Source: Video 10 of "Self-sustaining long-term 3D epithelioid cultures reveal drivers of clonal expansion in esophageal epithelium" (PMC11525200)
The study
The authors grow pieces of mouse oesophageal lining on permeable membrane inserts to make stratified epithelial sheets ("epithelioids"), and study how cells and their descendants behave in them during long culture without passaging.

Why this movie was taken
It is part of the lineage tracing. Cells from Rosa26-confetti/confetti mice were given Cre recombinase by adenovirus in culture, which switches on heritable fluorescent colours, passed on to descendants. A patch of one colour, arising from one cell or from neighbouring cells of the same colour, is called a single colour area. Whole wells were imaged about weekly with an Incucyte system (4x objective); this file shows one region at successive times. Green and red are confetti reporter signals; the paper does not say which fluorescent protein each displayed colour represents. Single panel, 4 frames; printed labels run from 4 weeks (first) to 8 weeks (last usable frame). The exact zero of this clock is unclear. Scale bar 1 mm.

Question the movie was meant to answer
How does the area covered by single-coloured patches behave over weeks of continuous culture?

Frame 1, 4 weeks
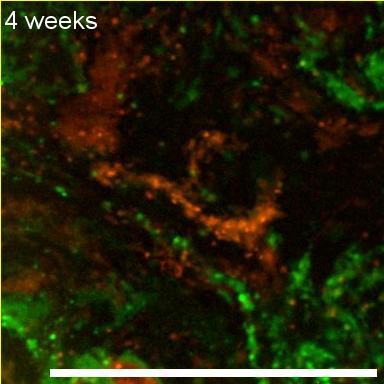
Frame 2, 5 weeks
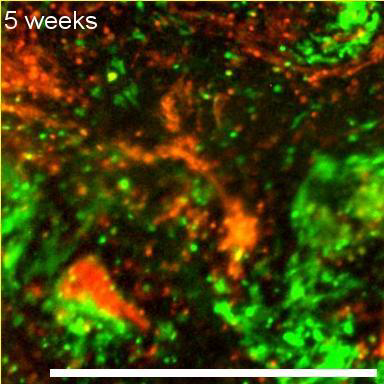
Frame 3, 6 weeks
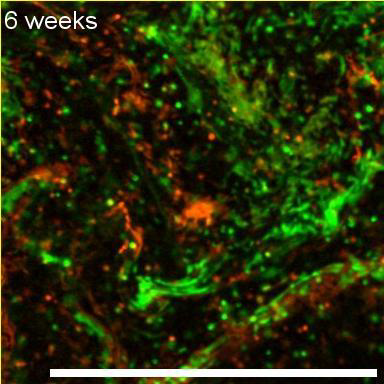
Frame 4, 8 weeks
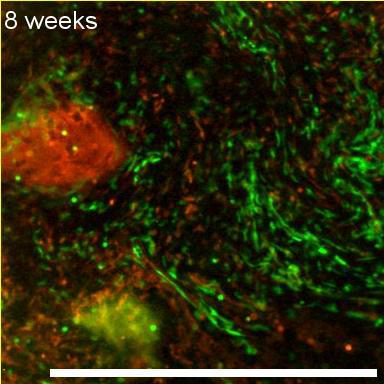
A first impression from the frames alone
Most labelled territory becomes finer-grained over the weeks, the opposite of the coarsening expected from neutral replacement in place. Seen: at 4-5 weeks much of the label lies in broad bands and clumps. At 6 weeks it lies in strands and small groups, and at 8 weeks mostly in single cells and short fine files. Overall labelled cover shows no steady trend (notes). Established: if basal cells are simply replaced by neighbours, the surviving lineages should form fewer, larger, cohesive patches. Inference: outside the compact patches, lineages may be broken up by cell intercalation, shear or migration about as fast as division builds them. The area of a single-colour patch would then report mixing as well as fate, and a lineage could 'disappear' as a patch while its cells persist. Sharper focus at 6-8 weeks and an unregistered field are serious alternatives.

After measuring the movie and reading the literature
Apparent break-up of patches is mostly focus
The apparent shift of coloured label into finer and finer pieces mostly disappears once differences in focus are allowed for, and wider views show patches growing coarser; only one of four shrinking patches looked at frays into separate spots, for a reason that is untested.

When a lineage patch shrinks in these oesophageal sheets, have its cells gone or merely spread out? The needed tests, following nuclei live and counting every cell of one colour through depth, cannot be run on weekly 4x images. Cell mixing is therefore untested here.

The first reader's impression is present. Outside compact patches the raw correlation length falls from about 16 to 8.5 um in red and 19 to 13 um in green between 4 and 8 weeks. But sharpness differs between frames. Blurred to the 5-week sharpness, red is 21, 17, 20, 17 um and green 23, 18, 21, 19 um, so nothing falls from 5 to 8 weeks. A drop of 17-21% from 4 weeks survives, already complete at 5 weeks and partly reversed at 6. Scrambled frames fall to 11-15 um, so strong break-up would have been detected; weaker break-up might not. The one other movie tested the same way gives no steady fall.

Wider fields go the other way in 2 of 2 analysed: label in cohesive surroundings rises overall in both colours, for green from 0.09 to 0.79 and from 0.48 to 0.85. Red in the widest field dips between 4 and 12 weeks first, which partly favours the reader but was not focus matched. The paper plots the coarsening: fewer, larger patches and constant total area. The claimed opposition to coarsening is not supported.

Scattered single labelled cells lie between patches in 5 of 5 other movies by eye. Whether they come from broken patches is untested. Of four shrinking patches looked at, one frays. In Video 8 a red patch, smooth at 8-10 weeks, becomes grainy: fine variation rises from 0.14 to 0.30-0.42 while its green neighbour stays at 0.08-0.14. Video 9's red patch stays in one piece, and the decaying patches of Videos 10 and 11 contract or vanish with no evident cloud of same-colour cells, though these three were judged only by eye. Inside the Video 8 patch, fine red and green signals are positively correlated, 0.34-0.78, which argues against simple alternation of red and green cells. The red also dims four-fold. A replacement-only model stays smoother than the data, but the model with neighbour swaps also falls short, so it does not settle the cause.

Extended Data Fig. 4d shows the grainy remnant without comment. Clone fragmentation is already a recognised problem in lineage tracing. I conclude that the trend is mostly a focus effect; dispersal during shrinkage remains possible in one patch.

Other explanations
1. Patches lose area partly by dispersal of cells: about 25%. FOR: 1 patch in V8, smooth at 8-10 weeks and grainy later; fine variation/mean 0.14 at 8-10 weeks, 0.21, 0.23, 0.19 in frames 6-8, 0.30-0.42 in frames 9-14, with the neighbouring green patch at 0.08-0.14. AGAINST: V9's red patch shrinks but stays in one piece to 20 weeks; the arrowed decaying patches of V10 and V11 contract or vanish without an evident cloud of same-colour cells, so 3 of 4 do not show it. In V8, fine red and green signals inside the patch are POSITIVELY correlated (0.34-0.78), not negative as expected for red and green cells taking turns; bleed-through, shared topography or doubly coloured cells could cause this. Red dims about four-fold; the red outline is threshold-based and grows from 0.12 to 0.32 mm2 late on, so may include other cells. Green saturation reaches 30% in some frames, but is only 5-9% in frames 8-11, where green still reads 0.11-0.13. Model: replacement alone gives 0.07 after 5 and 0.12 after 40 replacements per cell; swaps give up to 0.19. No model run reaches the measured values, and its start (0.07) is half the measured start (0.14), so it does not discriminate firmly. 2. Loss or blur of stratified label over sharp basal cells: about 40% as contributor; no z-data. 3. Replacement with ragged fronts: about 30% for V8; advancing green front not modelled. 4. Nuclear reporter dots making a contiguous patch look spotted: about 30% for some green areas. 5. Reporter dimming cell by cell: about 30% for V8. 6. Fibroblasts: about 10%; paper reports none, not specifically in these wells. 7. Unregistered field: about 50% as contributor.

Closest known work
Nearest on coarsening: PMC11525200 (opened), same images, reports fewer, larger SCA and constant total area; does not measure label outside SCA. Nearest on fragmentation: PMC9794873 (passages opened), states that clones fragment by rearrangement, migration, intercalation and random forces from division and loss, making clone data ambiguous. What would be left as new is only a case in epithelioids, resting on 1 patch and unproven. PMC11573201 (passages opened): growth differences among oesophageal cell-line clones; searched passages do not treat dispersal. PMC6131553 and PMC7075903 (abstract openings only): collective motion in confluent sheets, no lineage patches in what was read.

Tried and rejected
Unmasked or undetrended autocorrelation: dominated by one patch or slow gradients; no consistent trend, and with masking but no detrending some lengths rise at 8 weeks (V11). Otsu component size: dominated by merging at threshold; in V6 it rises steadily in both colours (green 0.025 to 24.7 mm2) but is kept only as supporting. V8 occupancy: dominated by the large green patch. V6 red label in sparse surroundings rises then falls, 0.15, 0.19, 0.26, 0.29, 0.23, 0.24, 0.20 at 0-24 weeks, and V7 red 0.15, 0.20, 0.19, 0.21, 0.22, 0.19, 0.17, 0.13: a modest rise in favour of the first reader, but focus was not matched and red cover changed, so it may only mean loss of small patches. V7 and V9 week-5 frames are wholly defocused and not used.

